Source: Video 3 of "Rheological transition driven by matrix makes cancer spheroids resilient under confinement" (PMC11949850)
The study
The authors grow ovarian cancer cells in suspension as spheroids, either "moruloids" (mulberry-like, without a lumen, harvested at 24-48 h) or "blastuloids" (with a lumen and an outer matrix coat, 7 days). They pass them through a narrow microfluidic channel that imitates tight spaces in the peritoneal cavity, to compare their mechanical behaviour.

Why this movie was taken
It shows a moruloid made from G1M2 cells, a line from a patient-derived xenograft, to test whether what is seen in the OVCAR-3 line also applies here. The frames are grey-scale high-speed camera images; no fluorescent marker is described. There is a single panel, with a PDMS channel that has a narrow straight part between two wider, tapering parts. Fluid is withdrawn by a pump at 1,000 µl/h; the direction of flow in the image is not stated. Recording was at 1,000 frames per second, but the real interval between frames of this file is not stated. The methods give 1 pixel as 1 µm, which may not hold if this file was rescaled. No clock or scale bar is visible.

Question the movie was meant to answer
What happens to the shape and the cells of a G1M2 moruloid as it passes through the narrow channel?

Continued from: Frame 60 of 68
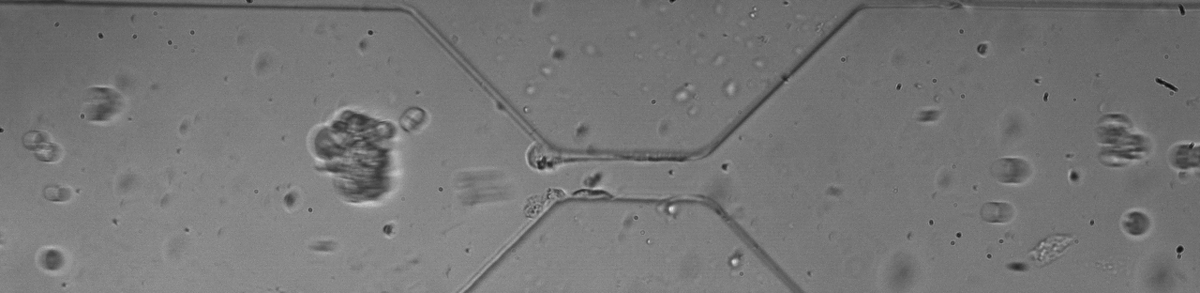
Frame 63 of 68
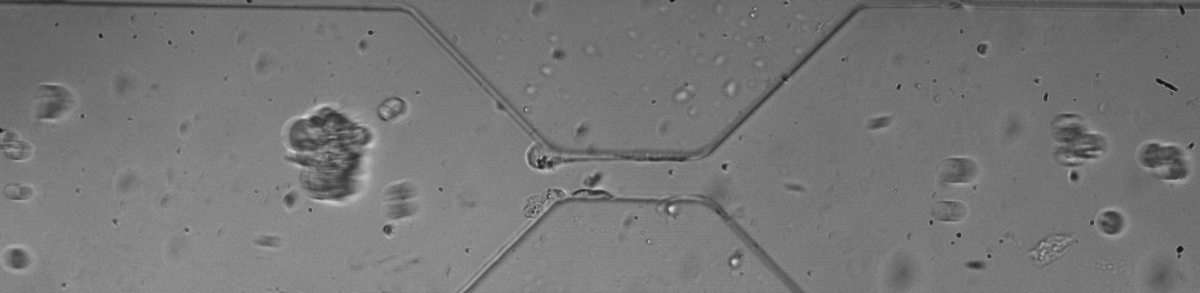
The freed moruloid keeps rolling without reshaping. Its mass nearest the throat's axis still travels farthest, the rear bulge swings toward the axis and the leading lobe turns toward the wall. Because clefts and bulges turn together and overall size barely changes, the fast recovery seems over. What remains is probably a stable, uneven packing held by cell-cell contacts, with no visible neighbour exchange; slower rounding could not be seen here.

The trailing doublet falls behind: clear fluid opens between it and the rear bulge, widening step by step to most of a cell's width as it drifts outward. This is what a free pair that merely followed the moruloid through the throat should do, not a piece breaking off. Its own two cells stay joined, having survived the throat together.

Behind them, the streaked body slows in the widening chamber and sharpens into stacked lobes, favouring a few adhering cells. It still gains on the moruloid. Upstream, cells approach the open throat, and a second multicellular cluster comes fully into view.

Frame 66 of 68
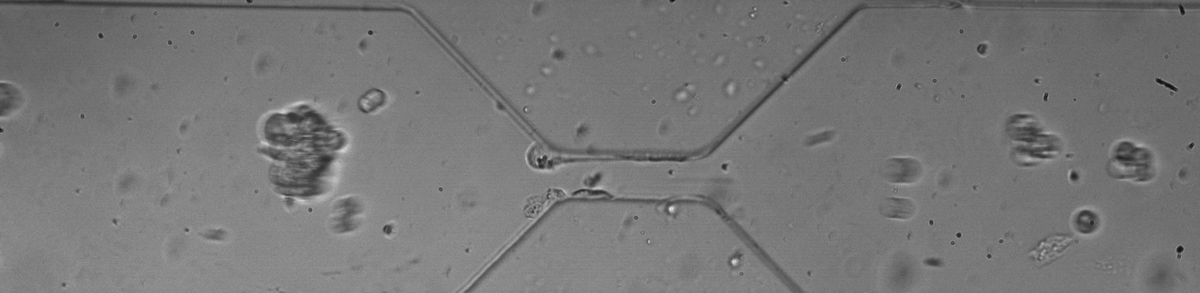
The freed moruloid keeps rolling as an intact unit, and nothing further suggests that its shape is recovering. Its mass near the throat's axis still travels farther than its outer lobe, while the clefts, pointed leading cell and rear bulge stay recognisable and overall length and width hold. Cell-cell contacts therefore seem able to resist the gentle shear of the wide chamber, with no visible neighbour exchange.

The leading edge on the axis side begins to cover a small stationary body without being deflected. That body is probably stuck to the floor or ceiling, with the moruloid riding at another depth.

The doublet that followed it through covers less distance than the moruloid and drops farther behind, as an independent pair would. The lobed group slows but closes on the rear flank, its lobes staying together as they tilt; clear fluid remains between it and the moruloid, so joining is not shown.

Upstream, a small object streaks into the throat, which remains open, while the two multicellular clusters stay short of the mouth.

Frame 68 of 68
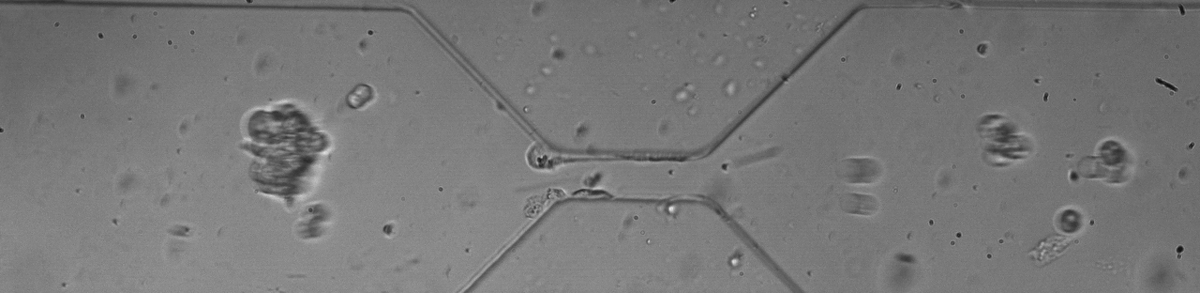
The freed moruloid ends the movie as an intact, uneven cluster, so passage caused no visible disintegration. Its size, clefts and bulging cells hold as the axis-side mass still travels slightly farther, consistent with slow rolling. It slides over the fixed body without deflecting, supporting different depths. Fast recovery was probably passive; slower rounding, internal neighbour exchange and small losses remain untested.

The lobed group moves about twice as far per frame as the moruloid and draws alongside its axis-side flank with clear fluid between them, so it is passing rather than joining. The doublet, its cells still paired, keeps falling behind.

Small objects continue crossing the open throat, while the larger clusters have not yet entered. In the farther one, a pale rounded cell moves ahead of its darker neighbours, so I was too quick to call it a single cluster: cells overlapping at different depths, rolling or a weakening contact could explain this.

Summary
G1M2 cells hold together as a solid cluster whose surface cells bulge individually. Here the pump pushes one such moruloid through a throat narrower than itself. The real frame interval is unknown, so times are frame numbers.

From frame 1 the moruloid fills the entrance and creeps, its tip moving only about a third of a cell diameter by frame 21 while fluid, and probably one cell, leaks past. Its overhanging rear lobes are gathered toward the axis, unequally, so parts of the cluster shear past each other. Over frames 24-40 the creep accelerates while free cells slow to about a fifth of their starting pace, as if the moruloid is sealing the mouth and suction is building. It is drawn wholly in by frame 43, slides as a full-width plug, and exits over frames 48-53 as flow surges. Downstream cells briefly go about three times their starting pace and settle near twice it, which fits discharge of stored pressure. By frame 55 the moruloid is about as wide as long, roughly twice the throat's width, with bulging cells visible again. It then mainly rolls without clear reshaping through frame 68.

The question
The movie answers this partly. The moruloid fits the throat by drawing in its overhanging lobes and filling the width (frame 43), then quickly becomes compact and broad (frames 53-55) and stays an intact, uneven cluster to frame 68. Shape change and rapid partial recovery are clear. Return to the original shape cannot be judged, because the cluster is already squeezed at frame 1.

No cell is seen to leave it. The two-cell body trailing it from frame 54 is almost certainly a free doublet that was upstream from frame 1, entered the throat behind the plug at frames 50-51 and was left behind by frame 63. Dark material along the throat wall was there from the start. Motion blur around frames 43-52 and the single focal plane hide individual cell stretching and neighbour exchange. This is one passage of one moruloid.

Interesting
1. The moruloid speeds up while the surrounding flow falls, then flow overshoots on release. This could be a feedback in which a better seal raises suction, or a pump fluctuation; yielding contacts and wall friction could both set the pace. Measuring pressure while varying wall coating, and disrupting cadherins or myosin separately, would help distinguish them.

2. The bilobed downstream moruloid keeps its narrow waist from frame 1 until it leaves view, and its lobes turn together by several degrees at constant spacing, so they are probably attached. It could be two clusters that met without coalescing yet; OVCAR-3 moruloids coalesce within 24 h of co-culture [PMC8358442]. It could also be one partly split by an earlier passage, which was not seen. Two-colour clusters followed for hours would test this.

3. A cell held at the throat's exit corner swings upstream as the flow weakens (frames 21-41) and is pushed outward again as the plug arrives. It may be elastically tethered to the wall and act as a gauge of the leak, although this is a guess. Tracking it under known flow steps would test it.

